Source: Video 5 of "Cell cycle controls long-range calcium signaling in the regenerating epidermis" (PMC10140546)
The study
The authors use two-photon microscopy of ear skin in living, anaesthetised adult mice to film calcium in the basal stem cell layer of the epidermis, and test how it relates to cell cycle stage and to cell-cell connections.

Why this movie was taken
It is one of several experiments that change the mix of cell cycle stages in the basal layer. Mitomycin C (MMC), put on the ear in petroleum jelly, was used to enrich for cells in G2. Left: littermate control treated with the DMSO vehicle. Right: MMC-treated mouse. Both were filmed 2 days after treatment. Green is the calcium sensor GCaMP6s (brighter when cytosolic calcium is higher); magenta marks basal cell nuclei (probably K14-H2B-mCherry; the caption does not name the marker). Frames were taken every 2 s for 30 min; the file may hold fewer distinct frames than that. The clock shows minutes:seconds. Playback is 80 times real speed. Scale bar 25 µm.

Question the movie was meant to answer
How does calcium activity in the basal layer of MMC-treated skin compare with that in vehicle-treated skin?

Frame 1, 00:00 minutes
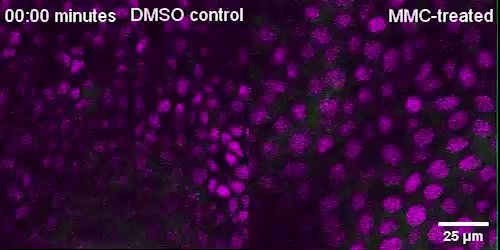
The basal stem cell layer is a single sheet of keratinocytes on the basement membrane, whose divisions replace cells that leave upward to differentiate. Its cells signal with calcium: in keratinocytes generally, IP3 receptors release it from the endoplasmic reticulum, pumps clear it within seconds to minutes, and gap junctions, largely connexin 43, can pass the signal to neighbours. GCaMP6s in the cytosol reports those rises.

The experiment shifts the cell cycle. Mitomycin C crosslinks DNA strands, so replication stalls and checkpoint kinases hold cells before mitosis, with replicated or nearly replicated genomes. If cycle stage governs calcium release, the treated sheet should signal differently.

The drug's effect already shows in the nuclei. Treated cells have large oval nuclei, many about 8 to 10 µm long and widely spaced, while control nuclei are smaller and crowded, as expected if treated cells keep growing without dividing. Size alone cannot prove G2, since DNA damage itself can enlarge cells, and uneven focal depth in the control may make some of its nuclei look smaller.

Calcium is near rest in both sheets: GCaMP6s is faint, with only weak patches between some treated nuclei and a dim one in the control. One instant says nothing yet about how often either sheet signals.

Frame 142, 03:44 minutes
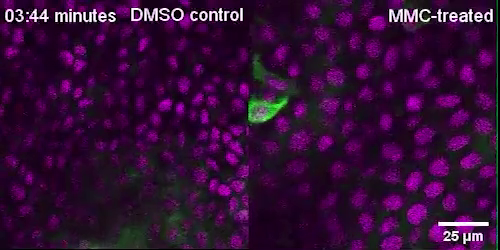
A basal cell in the treated sheet releases calcium throughout its cytosol and appears to bring in its neighbour. It is at rest at 03:28 and GCaMP6s fills it by 03:31, so the upstroke takes about 3 s. A rise this fast and cell-wide suggests emptying of the endoplasmic reticulum, probably through IP3 receptors, though entry from outside cannot be excluded. A touching cell is still at rest at 03:31, begins to rise at 03:34, peaks lower at 03:37 and is already clearing by 03:44. That order fits IP3 or calcium passing through gap junctions, although ATP released locally could do the same.

Weaker, briefer rises come first: a few adjoining treated cells around 00:57 to 01:10, single cells in each sheet at about 01:42, and another treated cell at 03:24. Most treated cells stay near rest, so the drug has not switched on continuous activity across the sheet.

In the control, one region gains a diffuse GCaMP6s haze over minutes. Its nuclei sharpen over the same period, so shifting focus may contribute. They remain smaller than treated nuclei, which strengthens the earlier size comparison.

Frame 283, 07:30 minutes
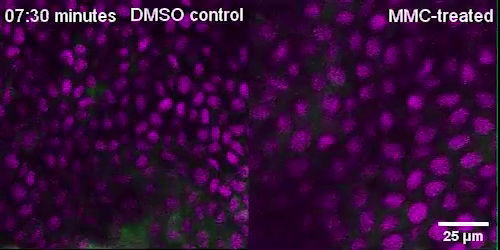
The same treated cell fires again at 05:52, this time together with about three touching neighbours. It had taken more than a minute to recover from its first release, half cleared by about 04:00 and near rest after 05:00, while its first partner was back at rest by 03:56. SERCA and plasma-membrane pumps must remove what channels let in, and the slower cell probably kept releasing or admitting calcium. All four cells are at rest at 05:48 and most are strongly raised at 05:52, with one still climbing at 05:55, so the group recruits within a few seconds. Gap-junction transfer of IP3 or calcium fits such rapid joining of touching cells, though a shared cue remains possible. The neighbours are near rest again by about 06:08; the first cell rises weakly once more around 06:30, before it too recovers by about 07:10.

A second treated cell, far from this group, is raised at 05:00 and at rest by 05:38. With quiet cells between them, separate local triggers fit better than a spreading wave.

Control cells signal too, in small single cells around 04:22 and from 05:12 to 05:44, and in another at 05:00. The haze persists while these transients come and go, so it probably reflects focal depth or baseline fluorescence.

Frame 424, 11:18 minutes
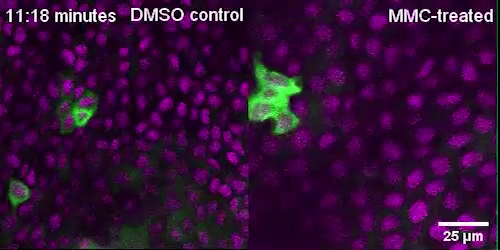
Calcium release involves small groups of adjoining basal cells in both sheets. In treated skin, about four neighbours rise together between 08:57 and 09:00 and another joins by 09:07; most clear by about 10:00, one more slowly. An earlier rise at 07:50 spans a pair of treated cells for about 15 s.

The treated cell that fired before pulses alone at 10:30, clearing to half within 10 s, and rises weakly around 11:08. At 11:15 it is strongly raised while two of its neighbours are still at rest, and by 11:18 about three touching cells have joined, the same ones as at 05:52. One cell therefore leads a recurring group, which fits IP3 or calcium passing through gap junctions. Its solo pulse shows that firing alone does not guarantee recruitment.

Control cells also cluster. A single cell fires at 09:10. One of two neighbours rises by 09:45 and the other by 10:04; the first clears by 10:45, but the second holds a plateau through 11:18, so release or entry continues there. Elsewhere four small cells rise at 11:02 and a fifth by 11:12. Treated clusters look larger partly because their cells are larger, so the drug has abolished neither signalling nor, apparently, local coordination.

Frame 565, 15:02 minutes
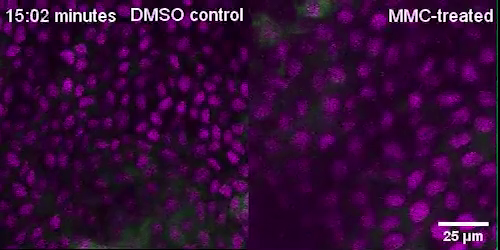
The treated group fires as a unit more than once, driven by a cell that barely recovers between pulses. After the 11:18 peak its neighbours fall most of the way to rest by 11:28 to 11:31, then rise again together at 11:34 and clear by about 11:47. The leading cell stays strongly raised throughout, peaks again at 11:50 to 11:56 with only a faint response in one neighbour, and fires alone at 12:35 before it is nearly quiet at 13:10. Shared pulses followed by solo ones suggest that transfer through gap junctions weakens, or that the neighbours become refractory, while the leader keeps producing IP3. Coupling also does not equalise recovery, since the leader clears far more slowly than its partners.

About three or four other treated cells, close to that group, are quiet at 14:14. One is strongly raised by 14:17 and the rest by 14:20, and they have largely recovered by 15:02. The earlier group stays quiet, so its cells may be refractory, or the new group had its own trigger.

Control clusters fade from 11:52 and are at rest by about 12:20, when two cells within the hazy region begin to rise; one remains raised at 13:10. The haze may therefore include real signal from slightly out-of-focus cells. Outside these groups both sheets stay mostly at rest.

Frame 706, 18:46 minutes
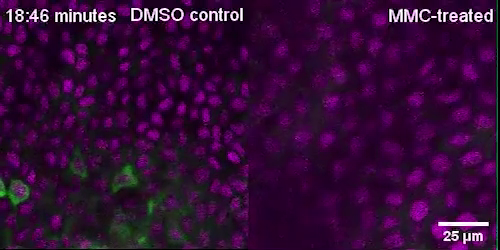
Control cells now fire in a staggered series across the region that was hazy, the longest active spell so far in either sheet. One cell, quiet at 15:53, is raised throughout its cytosol by 16:00. A second nearby cell begins at 16:22 and is strong by 16:28, others farther off join from 16:48 to 17:04, and by 17:28 new cells are bright while the first two fade. Two stay raised through 18:46, each for more than a minute. One of them had already held a long plateau around 10:30 to 11:20, so certain cells respond repeatedly.

Quiet cells lie between many responders, so this is not a simple spreading front. Probably a shared cue, or IP3 passing selectively through gap junctions, meets cells of differing sensitivity. Because this region may sit slightly off the basal plane, some responders could be differentiating cells just above it.

In treated skin, the last cluster recovers and only two neighbours rise, at 18:04; they are near rest by about 18:27. The control is therefore busier here, but one burst does not establish a difference in rate.

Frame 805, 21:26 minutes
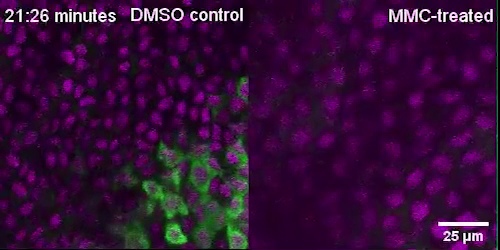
Control cells launch the largest coordinated calcium rise so far. The earlier burst dies out first: one new cell fires at 19:04, is nearly quiet by 19:40, and the sheet is close to rest at 20:06. Weak rises begin at the margin of the field around 20:18 and in a central cell by 20:32; several cells are strong by 20:51, and by 21:26 a dozen or more form an almost continuous patch about 50 µm across.

Several early responders, including the central cell and a broad one beside it, also fired in the burst four minutes before, so part of the patch re-excites sensitive or well-coupled cells. Another cell bordering the patch pulses at 21:10 and has largely cleared by 21:26. Recruitment between separate foci fits IP3 or calcium passing through gap junctions, though a shared cue remains possible. What appears to be the same recording, framed over adjoining tissue in another film of this study, shows cells beyond this field strongly raised by the equivalent of 20:32, so the response probably entered from outside.

Many responders are broad cells with dim nuclei, while some small, bright-nucleated cells stay quiet, so part may be suprabasal.

In treated skin, two neighbours rise at 18:52 and the cell that pulsed repeatedly before fires strongly but alone at 19:47, nearly clear by 20:34.

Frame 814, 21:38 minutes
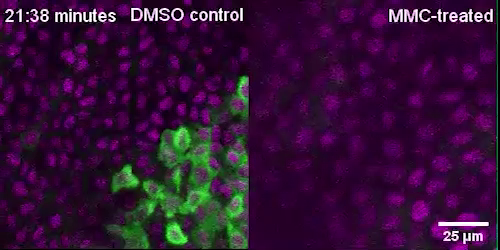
The control patch is still recruiting cells at its border, one or two at a time, while its earlier responders stay raised. A border cell still near rest at 21:32 is strongly raised by 21:36, and the cell beside it joins by 21:38. A cell inside the patch also brightens over these seconds. Stepwise recruitment next to active cells strengthens the case for IP3 or calcium passing through gap junctions, although ATP released locally could produce the same pattern.

One cell at the patch's flank stays weakly raised from 21:26 to 21:32, then fires strongly within about 4 s. That slow start and sudden upstroke suggest a threshold: calcium probably sensitises IP3 receptors until release feeds itself. A weak rise in a distant cell from 21:32 hints at separate triggers too.

GCaMP6s now also surrounds some brighter, small nuclei at the border, so basal cells probably take part. Treated cells stay near rest.

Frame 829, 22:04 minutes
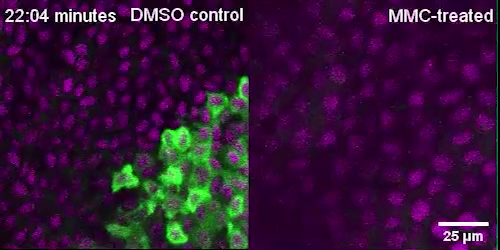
The control patch now fills gaps from within more than it advances, while its first responders begin to clear calcium. Two cells that were quiet or only weakly raised at 21:52 are strongly raised by 21:58 to 22:04: one inside the patch, among cells that have been active for half a minute, and one at the border that helps link the patch to other responders. The border cell had already pulsed at 21:10 and recovered, so this is its second release, probably on refilled stores. Late or repeated firing beside long-active neighbours means contact alone does not set the timing. The interior cell probably needed longer to accumulate IP3, or had a higher release threshold or weaker coupling.

Clearance is uneven. A broad cell and several interior cells dim by 22:04, yet the flank cell stays strongly raised for about 30 s after its upstroke, suggesting continued release or entry.

The crowded, small-nucleated cells beyond the patch remain mostly at rest, so the signal is contained, perhaps by low coupling or a different layer. The distant weak rise fades without recruiting neighbours. Treated cells remain near rest.

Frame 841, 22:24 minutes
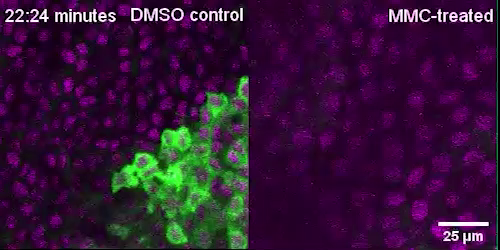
The control signal now passes cell to cell along a short chain, joining the flank cell to the main patch. The flank cell's neighbour, weakly raised since about 21:52, jumps between 22:04 and 22:08 and is strongly raised by 22:14. The next cell, between that neighbour and the patch, is only weakly raised at 22:14 but full throughout its cytosol by 22:20. The first step therefore takes about 30 s from the flank cell's upstroke and the second about 12 s. This order, with a weak phase before a sudden jump, favours relay through gap junctions with regenerative release in each cell, although local ATP could also do it. The second cell had an active patch cell on its other side and fired only after the relay cell did, so it may have needed input from both sides.

Another cell bordering the relay cell rises faintly around 22:14 and subsides without firing, as if it stayed below threshold.

Behind this edge, the broad cells continue to clear calcium, while the bright pair near the patch border stays raised. Treated cells remain near rest.

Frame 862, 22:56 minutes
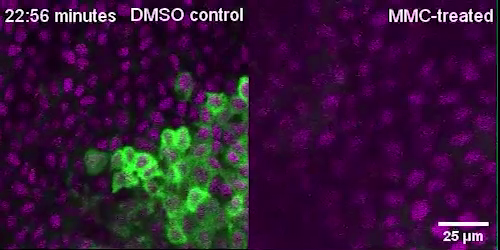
The control signal keeps advancing from the relay chain into cells that had stayed quiet. Two adjoining cells beside the flank and relay cells are only faintly raised at 22:36, clearly raised by 22:40 and strong by 22:46. One is the cell that rose faintly around 22:14 and subsided, so a second or longer input carried it over threshold.

By 22:52 a broad cell just beyond this pair is moderately raised, continuing the outward order. Over the same few seconds another cell rises beyond the patch border, separated from it by quiet small-nucleated cells. Such a skip is hard to explain by contact within this plane alone; diffusing ATP, coupling through cells out of focus, or an independent trigger are possible.

Behind the front, the brightest interior cell loses about a fifth of its GCaMP6s signal between 22:46 and 22:56, while a cell deeper in the patch brightens slightly, so release and clearance are balanced differently from cell to cell. The bright border pair remains raised. Treated cells stay near rest.

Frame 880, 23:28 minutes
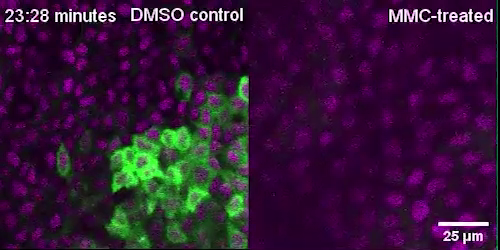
The control signal now closes gaps inside its territory while reaching only sparsely beyond it. A quiet cell between the relay cluster and the bright border pair begins to rise around 23:12 to 23:20 and is strong by 23:28, so it joined late despite long-active neighbours, again as if slow to reach its release threshold.

Outward, the broad cell beyond the cluster subsides by 23:08 without firing fully. A slender basal cell farther out rises from about 23:20, with quiet tissue between, and a fainter one appears nearby. Above the patch, a second isolated cell rises by 23:08, beyond the first responder, and fades by 23:28. These weak, skipping responses suggest diffusing ATP or coupling out of plane, with too little input at this distance for full recruitment.

Near the lower edge, where broad cells had been clearing, one rises again from 23:08 and its surroundings follow, probably on partly refilled stores, though these may be new responders. Some upper and lower patch cells clear meanwhile. Treated cells stay near rest.

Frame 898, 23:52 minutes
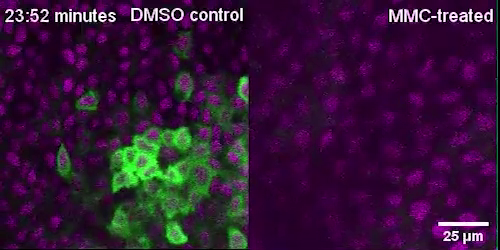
The control signal now spreads mainly as scattered single cells while the patch behind it partly clears. A basal cell about 30 µm from the relay cluster, quiet at 23:30, begins to rise by 23:34, is strongly raised by 23:40 and remains raised, though dimmer, at 23:52. The far cell beyond the patch, which had faded by 23:28, rises again by 23:34. A weak responder nearer the patch follows only around 23:44. Because nearer cells do not always fire first, a simple diffusing front is not enough. Diffusing ATP could still be the cue if cells differ in receptors or release threshold, but coupling out of plane or independent triggers also remain possible.

Within the patch, an early responder that had partly cleared climbs to strong again between 23:28 and 23:40, while two bright cells lose about half their signal by 23:52. The relay cluster stays strongly raised, more than two minutes after its flank cell's upstroke, so release or entry must be offsetting the pumps. One cell enclosed by these active neighbours is nearly quiet although it was raised from about 21:20 to 23:20; its stores or IP3 receptors have probably not recovered enough to respond again. Treated cells stay near rest.

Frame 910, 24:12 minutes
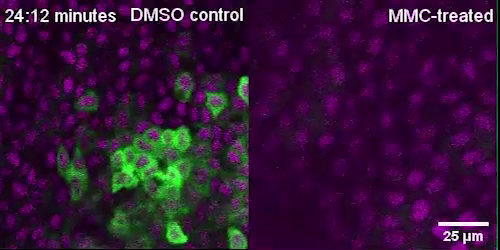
An outlying control responder now appears to recruit neighbours of its own. The slender basal cell far from the patch has been raised since about 23:20; adjoining cytosol begins to brighten between 23:56 and 24:06, and by 24:12 two neighbours are raised while the slender cell itself starts to dim. Fresh recruitment beside an isolated active cell favours gap-junction transfer here, although ATP released locally could do the same; the delay of roughly 40 s suggests slow accumulation to threshold.

Beyond the patch, the border cell that pulsed at 21:10 and again from 21:58 climbs from weak at 24:00 to strong by 24:12, its third release. Of two other outlying cells, one clears by 24:00 and the other falls to about half.

The cell enclosed by active neighbours also responds again: nearly quiet at 23:52, it is clearly raised from 24:00. It had been active early in the patch, so it was probably refractory for about half a minute and has now recovered. Broad cells on the flank and the relay cluster meanwhile begin to soften. Release, recovery and renewed release therefore coexist within one territory. Treated cells stay near rest.

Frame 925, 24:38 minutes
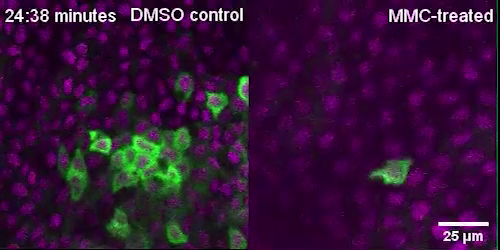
A single large treated cell releases calcium, the first clear rise in that sheet in over four minutes. It is at rest at 24:34 and strongly raised out to its pointed edge by 24:38, so the upstroke takes under 4 s and fits regenerative release. Treated cells therefore still have strong release late in the movie; what has been scarce over these minutes is triggering or spread. No neighbour has clearly answered, with only a trace of a rise in the cell below, though only seconds have passed.

In the control, a cell between the patch and the slender outlying group goes from rest at 24:18 to clearly raised at 24:22, and stays bright. It lies within a few micrometres of an active cell at the patch edge and may touch it, so direct relay is as likely as ATP or out-of-plane coupling.

Within the patch, a cell of the relay cluster that had dimmed by 24:24 is strong again by 24:32, another sign of renewed release. Meanwhile one of the long-lasting border pair fades markedly, its partner dims, and the rest of the relay cluster softens: recovery now outweighs recruitment.

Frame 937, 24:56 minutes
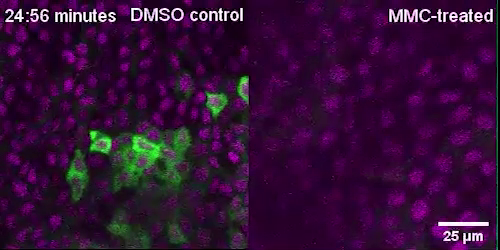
The lone treated cell clears its calcium within seconds and recruits no neighbour beyond a trace. It is still strong at 24:40, less than half as bright by 24:44, faint at 24:48 and essentially at rest by 24:56. Its pumps therefore work well despite the drug, and its release was a single brief pulse. Any IP3 or calcium passed to neighbours was too little or too short-lived to reach threshold; weak coupling is another possibility.

That rapid decay sharpens the contrast with control cells that have stayed raised much longer, probably because release or entry continues there. The control is now mostly recovering, with no clear new recruitment. A bright cell at the patch's flank fades markedly by 24:48 and the broad cells decline. In the outlying group, the slender cell that fired first clears by 24:48 while the two neighbours that joined it stay raised, so they no longer depend on its calcium. The brightest inner cell, the cell between patch and outlying group, and one beyond the patch border remain strong, so recovery is set cell by cell.

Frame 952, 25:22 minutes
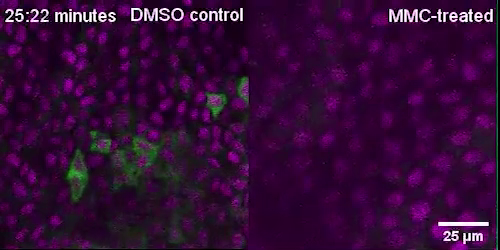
The control sheet is ending its large calcium response, as pumps return most of the patch to rest and no new recruitment is clear. Cells on the side away from the outlying group go first, nearly quiet by 25:10, along with the broad cells. The brightest inner cell declines more gradually and is only weakly raised by 25:22.

The cell between the patch and the outlying group holds a plateau until about 25:04, roughly 40 s, then falls to less than half by 25:22. This fall is slower than the lone treated cell's, which halved in about 6 s. Declining release or entry probably still opposes the pumps as the plateau ends, so decay times alone do not show which cells pump faster.

The two outlying neighbours recruited by the slender cell stay raised, now for more than a minute and well after the slender cell cleared, so this is not a general loss of focus. The outlying cell beyond the patch border also persists, though dimmer. Quiet neighbours do not answer, perhaps because IP3 or ATP has run down. Treated cells remain near rest.

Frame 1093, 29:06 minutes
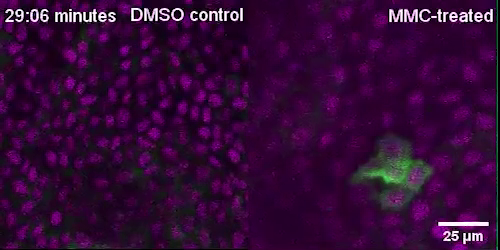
A treated cell releases calcium repeatedly and its neighbours increasingly join. It is the cell that pulsed at 24:38. It fires again at 25:48 and at 26:43, in a run of closely spaced peaks at 26:59, 27:08 and 27:18, then at 28:12 and 29:00, near rest before most new bouts. Repeated emptying and refilling of endoplasmic reticulum stores, driven by lasting IP3 production, would fit. The 24:38 rise was therefore the first of a series, and its single pulse did not mean that triggering had ended.

The cell below it follows most of these pulses, clearly at 25:52, 27:08, 27:18, 28:12 and 29:00 but hardly at 26:49. At 29:00 source and lower cell are raised, and by 29:04 two more touching cells have joined, all less bright than the source. Gap-junction transfer from a repeating source is likely, so weak coupling alone does not explain the near silence at 24:38, though shared ATP remains possible. Elsewhere in the treated sheet, a cell that belonged to the earlier firing group pulses alone at 25:42 to 25:52.

Control cells, including the outlying pair, fade by 25:58, are near rest by 26:36 and stay quiet, so the contrast between sheets has temporarily reversed.

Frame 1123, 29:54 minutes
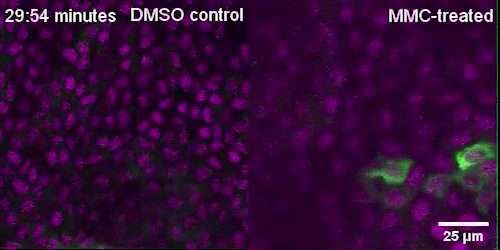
The repeating treated cell quickens its calcium pulses, while a second source nearby recruits its own group. The repeating cell, which fired at 29:00, is faint by 29:22, strong again at 29:29, near rest by 29:44 and strong once more from 29:48 to 29:54. Successive upstrokes are now 20 to 30 s apart, against about 50 to 70 s for most earlier bouts, apart from the close run around 27:00. Such a rhythm fits IP3-driven release alternating with SERCA refilling, with a rate that changes with stimulus strength. The cell below rises weakly with both new pulses, but the other neighbours that joined at 29:04 do not, so transfer is selective or varies from pulse to pulse.

The second cell is weakly raised at 29:32, strong by 29:36 and still strong at 29:54. A neighbour below is raised by 29:36 and two more nearby by 29:42, an order favouring gap-junction relay, though ATP could also do it.

Control cells stay quiet. Over the movie, treated cells keep pulsing and local spread, but only the control shows a large, minutes-long patch; one field each cannot establish rates.

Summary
Basal keratinocytes release calcium in bursts, probably from the endoplasmic reticulum through IP3 receptors, and pumps then clear it. Neighbours join through gap junctions, local ATP or both. In treated skin, whose nuclei are larger and more widely spaced, one cell fires repeatedly (03:31, 05:52, 10:30, four peaks from 11:15 to 12:35, 19:47), sometimes alone and sometimes leading the same touching neighbours within about 3 s. Other treated groups fire at 09:00 and 14:17. Control cells at first fire singly or in small clusters, then in a scattered burst (16:00 to 19:14). From about 20:20 a coordinated patch builds, re-exciting several burst cells and holding a dozen or more by 21:26. It grows by stepwise recruitment, a short relay (21:36 to 22:20), scattered outlying responders and renewed firing. It shrinks from about 23:50, cell by cell, and is near rest by 26:36. Treated cells are mostly quiet from 20:34 until one fires at 24:38; it pulses repeatedly to the end with variable neighbour responses, while a second source recruits its own group at 29:32.

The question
The movie answers this partly. MMC-treated skin keeps calcium activity: single cells and small groups fire with fast upstrokes and effective clearance, so treatment abolished neither release nor local spread. Before 15:00 raised calcium covers more of the treated field (about 1.4% against 0.5% on average), partly because its cells are larger; leaving out 20:30 to 26:00, the sheets are similar (1.3% against 1.0%). The main difference is the control's large, minutes-long patch. That is one episode. The demecolcine film in this study appears to show the same control recording over adjoining tissue, so it is not a second example. The Cdkn1b control has a comparable patch, but the Cx43 control has only briefer clusters. Its absence from one treated field therefore cannot show suppression. Treated nuclei also dim by about a third, so focal drift or bleaching may hide weak events. Nuclear size fits arrest but does not prove G2. Rates need more mice and fields.

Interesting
Two treated cells act like local pacemakers: one early (03:31 to 12:35), one late, with upstrokes quickening from about a minute apart to 20 to 30 s, apart from a faster run near 27:00. Their neighbours answer some pulses and not others. I am confident of the repeats, but not of the cause. Some basal cells in untreated mouse ear skin also spike several times in 10 min (PMC5919969), so DNA damage need not be involved. Longer filming with a cell cycle reporter and a DNA-damage marker would test this.

Control cells differ in duration: some stay raised for over two minutes, and their final decay is slower than that of brief treated pulses. Continued release or entry, rather than slow pumping, is moderately likely. Blocking store-operated entry or IP3 receptors would separate these.

Control recruitment mixes relay between touching cells (22:04 to 22:20) with jumps across quiet cells (22:52, 23:34), and several cells fire two or three times. In other work on mouse ear skin, waves spread radially from hair follicles at about 1 µm/s for about 90 s (PMC5919969); this patch is slower to build, lasts longer and is less regular. Gap junctions and ATP may act together, but out-of-plane coupling could explain the jumps. I am confident of the pattern within this plane only. Fast volumetric imaging with connexin 43 loss or apyrase would test it.

